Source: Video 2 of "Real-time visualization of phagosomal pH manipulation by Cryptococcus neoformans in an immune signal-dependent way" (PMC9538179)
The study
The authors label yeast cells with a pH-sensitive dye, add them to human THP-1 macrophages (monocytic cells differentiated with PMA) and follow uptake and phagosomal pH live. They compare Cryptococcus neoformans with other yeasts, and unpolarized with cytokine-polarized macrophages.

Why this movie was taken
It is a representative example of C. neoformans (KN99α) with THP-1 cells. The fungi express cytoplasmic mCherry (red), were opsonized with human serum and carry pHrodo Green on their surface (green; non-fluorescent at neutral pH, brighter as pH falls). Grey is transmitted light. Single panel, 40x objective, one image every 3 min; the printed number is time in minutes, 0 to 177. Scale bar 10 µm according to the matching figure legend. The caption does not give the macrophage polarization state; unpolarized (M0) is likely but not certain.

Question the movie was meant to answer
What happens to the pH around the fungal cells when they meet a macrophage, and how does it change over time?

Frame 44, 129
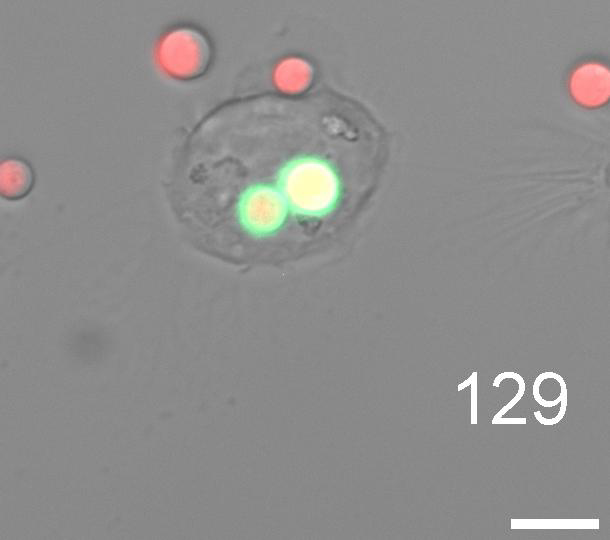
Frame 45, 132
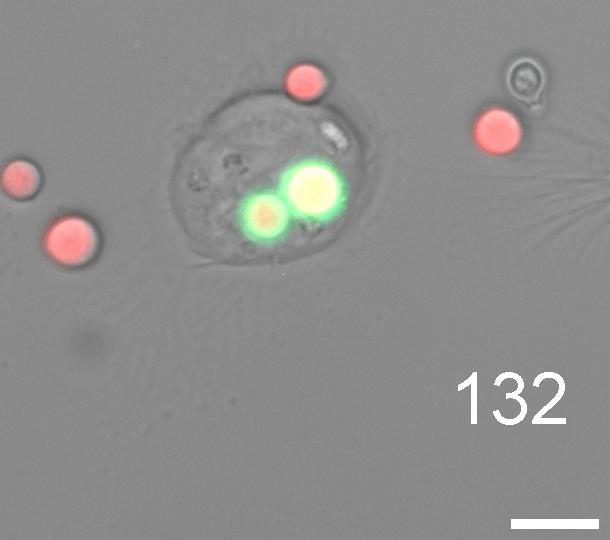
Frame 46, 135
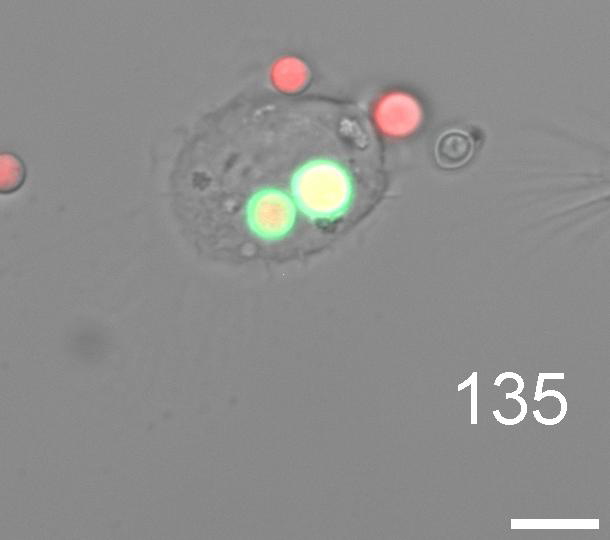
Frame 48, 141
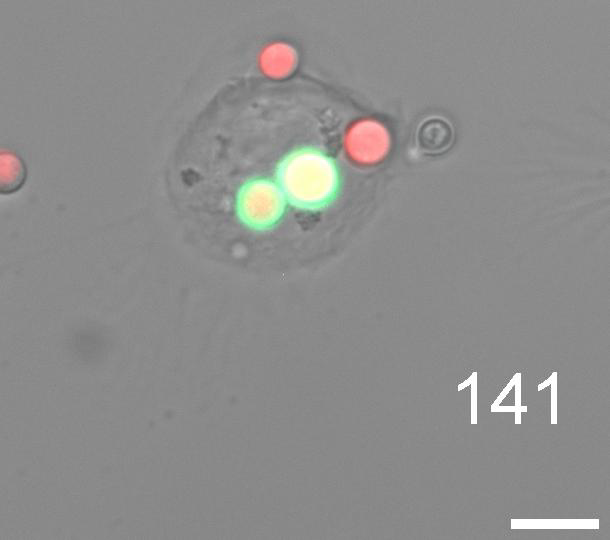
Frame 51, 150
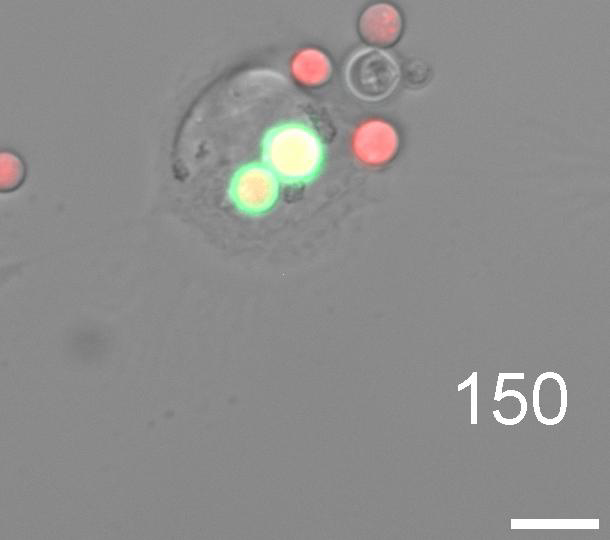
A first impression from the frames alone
A macrophage with two acidic phagosomes holds two more yeasts for 57 and 42 min without acidifying them. Seen: the third yeast stays at the margin from clock 120 and the fourth from 135. Both keep mCherry and show no pHrodo to 177, although the first yeast lit up about 30 min after contact in the same cell. Inference: uptake may stall after two meals because membrane, receptors or actin are limiting. These yeasts may instead be less opsonized, have thicker capsules, or sit in sealed compartments that do not acidify. Known background: the cryptococcal capsule resists phagocytosis. This is one cell, so the cause is open.

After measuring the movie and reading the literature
Late yeasts stick to a fed macrophage, unacidified
Two yeasts that touch one macrophage already holding two acidic yeasts stay at its edge without turning acidic until the movie ends, but in another movie of the paper two yeasts lingered longer on a macrophage with no acidic yeast inside, so a full macrophage is not needed to explain it.

When a macrophage has swallowed two yeasts and both have turned acidic, does it slow down on the next ones? The first reader saw two later yeasts stay red at the edge of such a cell and suggested that uptake may stall after two meals. The test this needs, delay against load over many cells with an outside-yeast stain, cannot be run here.

The observation holds for 2 of 2 late yeasts in one cell. The pHrodo ring around yeast 3 (120-177 min) and yeast 4 (135-177 min) stays at the level of non-acidic yeasts, while the same measurement picks up yeast 1 at 69 and yeast 2 at 81 min. One correction: yeast 3 is not touching the cell body at 120; ruffles reach it at 126 and it abuts by 129-132. The dwells are about 45-54 and 42 min.

Are they inside? They sit in notches of the margin and later at or over the thin edge. Their dark refractive rim is kept, whereas it weakened in 3 of 3 yeasts that acidified. That leans towards attached but not sealed. The measure is noisy: yeast 3 dipped to 14 at 144 and floating yeasts vary with focus.

The load idea fails its natural control. In Video 8, 2 of 2 yeasts on a macrophage without acidic contents stay at the edge longer. One arrives at about 60 min, moves inward at 147-156 and turns green at about 162; the other is still red at the edge at 195. So long dwell does not need acidic load and can still end in acidification. Caveats: one control cell, polarization unknown, and the first of these yeasts may have been partly enclosed earlier. A second yeast acidified after a first in 3 of 3 cells followed, but that is a load of one; an effect at two is untested.

The paper times fluorescence from uptake and does not analyse load. Figure 1B shows this cell with the two red yeasts but does not discuss them. Behavior 3, phagosomes that never acidify (26% in M0, 48% in M2), is the main rival if the yeasts are inside. Inefficient uptake of C. neoformans is already known: Figure S3 shows few infected macrophages, another live study saw no wild-type uptake, and attached-but-not-internalized yeasts are routinely counted.

Verdict: a real but ordinary observation; its cause is untested.

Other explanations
1. Prior load stalls uptake (first reader's idea), about 7%. For: order of events in 1 cell; yeasts 1 and 2 lit within about 30 min, yeasts 3 and 4 had not by 42-54 min. Against: longer dwell for 2 of 2 yeasts on an unloaded cell; a second yeast acidified after a first in 3 of 3 cells where I could follow it (this movie; Video 8 upper cell; Video 1, S. cerevisiae). These have a load of one, so an effect at a load of two is untested.
2. Sealed but non-acidifying compartment, the paper's behavior 3, about 15%. For: 26.19% of C. neoformans events in M0, 32.26% in M1 and 47.53% in M2 never acidified; membrane spans yeasts 3 and 4 at 144. Against: rim contrast does not fall as it did in 3 of 3 yeasts that acidified, and they stay marginal.
3. Little active dye or opsonin on these yeasts, about 8%. For: pHrodo is invisible at neutral pH so it cannot be checked; unlabelled daughters are possible. Against: the batch was opsonized and stained together, and 2 of 2 yeasts taken up by this cell lit.
4. Detection failure, under 2%: yeasts 1 and 2 saturate green in the same frames.

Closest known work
Nearest opened: PMC9589029 (passages read), live video of macrophages with several fungi; wild-type C. neoformans was not taken up at all during the experiment and the acapsular mutant only infrequently. Same: yeast near or on macrophages without uptake. Differs: mouse peritoneal macrophages, and no serial meals in one cell in the passages read. It also counts macrophages with over 10 C. glabrata, so two yeasts is not a general ceiling.
PMC3931709 (passages read): separates attached from internalized C. neoformans; the attached fraction rises when actin or microtubules are blocked. Population flow cytometry, not single cells.
PMC3809565 (passages read): times engulfment from contact to ingestion for C. albicans; no prior-load test in passages read.
PMC9538179 (source, read): behavior 3 and poor C. neoformans uptake.
PMC9302974 and PMC7948798: abstract openings only.
Left as new: only the anecdote of two late yeasts on one loaded cell. I found no paper testing cryptococcal load against contact-to-acidification delay, but searched only open titles and abstracts.

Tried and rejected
Rim contrast as a test of sealing: it fell at or before acidification in 3 of 3 yeasts tested, but values overlap and depend on focus, so it is not proof. Blue channel as transmitted light is contaminated by bright green (yeast 1 from 69 min). First segmentation output was truncated at frame 42, redone. In Video 8 the first segmentation merged the pair; a watershed track separated them, losing frames 39-40. Dwell in Videos 4 and 6 is by eye only; Video 4's main yeast is labelled internalized by the authors and Video 6's cell border is unclear. Videos 5 and 7 were not opened. Load against delay over many cells, outside-yeast stain and membrane sealing cannot be tested with these data.

